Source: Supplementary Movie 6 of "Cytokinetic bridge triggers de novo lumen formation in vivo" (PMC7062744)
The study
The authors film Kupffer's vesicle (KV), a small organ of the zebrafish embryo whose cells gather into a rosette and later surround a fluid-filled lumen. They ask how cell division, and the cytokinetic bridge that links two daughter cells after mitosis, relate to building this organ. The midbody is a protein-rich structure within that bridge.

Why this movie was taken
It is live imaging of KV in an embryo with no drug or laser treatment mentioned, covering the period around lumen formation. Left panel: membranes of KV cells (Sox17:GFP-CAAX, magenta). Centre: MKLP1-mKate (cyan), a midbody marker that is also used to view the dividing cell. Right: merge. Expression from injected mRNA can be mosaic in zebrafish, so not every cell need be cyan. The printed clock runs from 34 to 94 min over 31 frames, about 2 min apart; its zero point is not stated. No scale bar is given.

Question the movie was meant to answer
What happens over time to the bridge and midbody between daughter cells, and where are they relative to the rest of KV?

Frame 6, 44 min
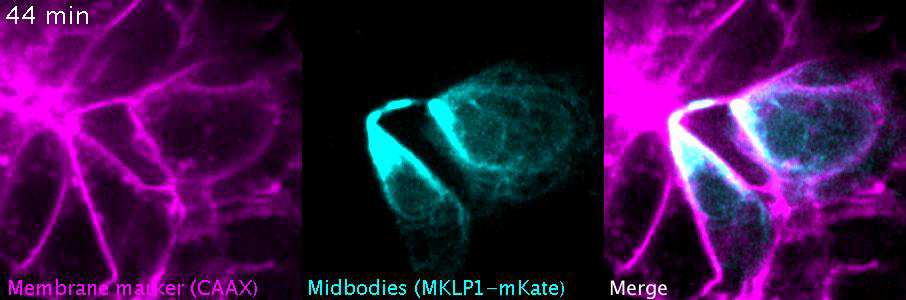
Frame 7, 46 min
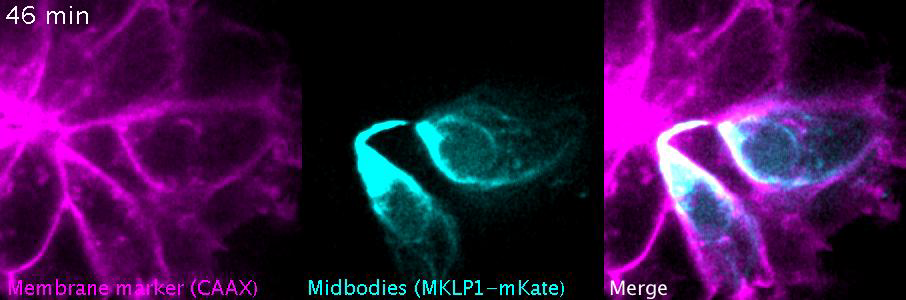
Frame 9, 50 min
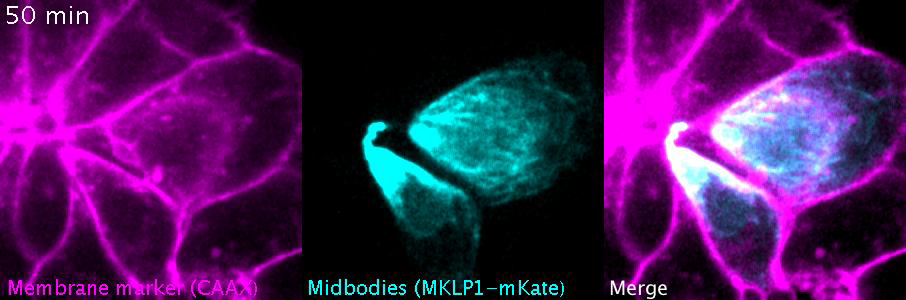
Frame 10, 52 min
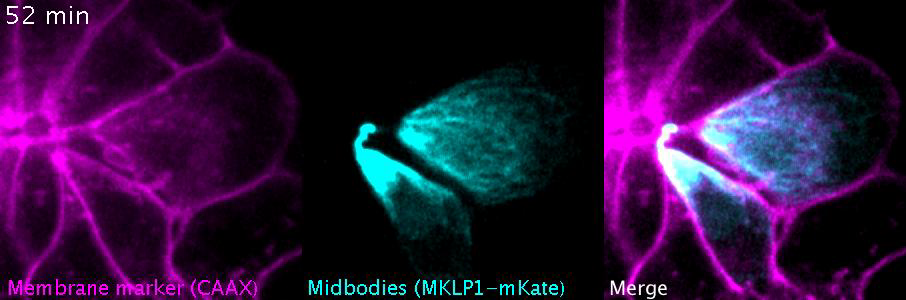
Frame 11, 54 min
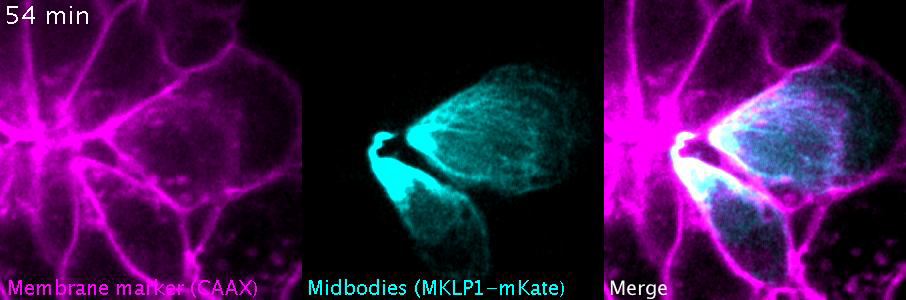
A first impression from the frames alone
Linked sisters bring their apical ends together over an intervening cell, first under a straight bridge and then after it has curled. Seen: the bridge arm is straight while the gap between the sisters' apical ends starts to close (from about 42 min). The arm collapses to a curled stalk between 48 and 50 min, yet the approach continues until the MKLP1 pools meet in projection at about 64 min. The neighbour beneath narrows to a sliver. Established: cells joined by a bridge can be held close to one another. Inference: there may be two stages, one in which the bridge holds or pulls the sisters toward a shared apical site, and a bridge-independent one such as rosette-wide apical constriction. The bridge could act as a drawstring across a non-sister cell, which the background does not anticipate.

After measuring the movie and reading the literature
Sister cells meet after bridge loosens
In one filmed pair of daughter cells in a developing fish organ, the inner tips kept approaching after the thin bridge between them came loose at one end, and the outer cell closed on an unrelated cell edge about as fast as on its sister.

Cause is untested here: no movie cuts this straight bridge or follows many pairs, so what follows describes 1 sister pair in 1 embryo. Movie 5 is a second view of it; the other two movies opened hold no comparable pair.

In Kupffer's vesicle, cells crowd into a rosette whose centre opens as a lumen. Two MKLP1-labelled sisters are joined by a bridge that runs over an unlabelled neighbour's apex. The first reader saw them approach first under a straight bridge and then after it had curled, and proposed a drawstring followed by a second stage.

The sequence is largely there. Tip distance stays at 65-68 px at 34-40 min, then falls to 51 at 48, 41 at 50 and 26 at 60, with the arm collapsing from 45 to 22 px at 48-50. Mean approach is 1.8 px/min before and 1.6 after. An automatic body gap disagrees in part: it starts earlier and stalls at 52-60 before merging near 64. Saturation and a plane or crop shift limit both.

Two parts need correcting. The neighbour's apex narrows, but its body still stands between the sisters from 66 to 90 min. And the paper marks the far-end gap as the first cleavage at 38 min, so the sisters may be unlinked for most of the window. A thin membrane link until 48 min remains possible, because the far gap widens only then.

The drawstring does badly. In Movie 5 the tips moved apart, 82 to 114 px, at 16-38 min while bridged, and they did not spring apart at release. The outlying tip closes on one non-sister membrane edge at 1.9 px/min, against 2.0 on its sister. That is one hand-read edge, on the same side as the sister, so it shows motion that is not sister-specific, without excluding an inward pull. An automatic rosette focus was too unstable to do more than agree in direction; it also showed that the arm root is near the rosette's edge, not at its focus. Ordinary apical clustering with one-sided release of the bridge is simplest; the driver is inferred.

The source paper already has the main biology: sisters move from over 10 to under 5 um apart, perhaps because they stay connected, and the bridge is cut on one side and then the other, with 17 pairs plotted. Its ablations were scored by lumen area. Its text never mentions an intervening cell or recoil. What is left is small and rests on one event.

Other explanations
1. Drawstring, then a bridge-independent stage (about 10%). For: extended arm to 48 min, shortening with the gap. Against: in Movie 5 the tips moved apart, 82 to 114 px at 16-38 min, while bridged; no spring-apart at release; one mean rate before and after; same closing rate on a non-sister edge. The body-gap stall at 52-60 would fit a change of stage, so two stages are not ruled out.

2. Passive tether limiting separation until the rosette forms (about 20%). For: tip separation levels off at 103-114 px at 24-40 min in Movie 5; the paper proposes it. Against: first cleavage marked at 38 min; not tested here.

3. Projection, focus or landmark artefact (about 5%). For: Movie 5 is a projection; saturation; the 64-66 min shift. Against: collapse and tip approach appear in both renderings.

4. Stiff spacer (below 5%, overlaps with 2). For: the largest step coincides with collapse, 10 px in Movie 6 and 21 px in Movie 5. Against: one event, 2 min sampling, elbow moves as the arm collapses; the outlying tip to the non-sister spoke shows no such jump (50.2 to 46.6 px).

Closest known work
Nearest: PMC7062744 (source, opened in passages): same embryo; sister approach, one-sided then second cleavage, and connected sisters packing together. Left as new: only that in this 1 pair the tips go on closing after collapse, over a non-sister apex, and at the rate of one non-sister edge.
PMC12148018 (opened in passages): KV daughters stay together, with bridges pointing to the rosette centre; no tip distance against bridge shape in the passages read.
PMC8933627 (opened in passages): centrosome movement to the bridge in pre-abscission; not sister convergence.
PMC9730121 (review, opened in passages): bridges in cultured cells are under tension and retract when cut; tension in tissue not measured to the authors' knowledge.
PMC5702049 and PMC10212091 (abstracts only): sister placement in intestinal organoids by basal tethering; Rab proteins, cilia and lumen in KV.

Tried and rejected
Movie 5 as a repeat: rejected, same embryo. Automatic body gap alone: kept as a check that partly disagrees. Automatic rosette focus: unstable, used only for direction at 40-60 min in Movie 5. First registration gave no output; a coarser one worked. Comparison over many unlinked pairs: not possible, one readable spoke only. 'Pools meet' as sisters becoming neighbours: rejected. My earlier statement that the arm root sits beside the rosette focus throughout: withdrawn.

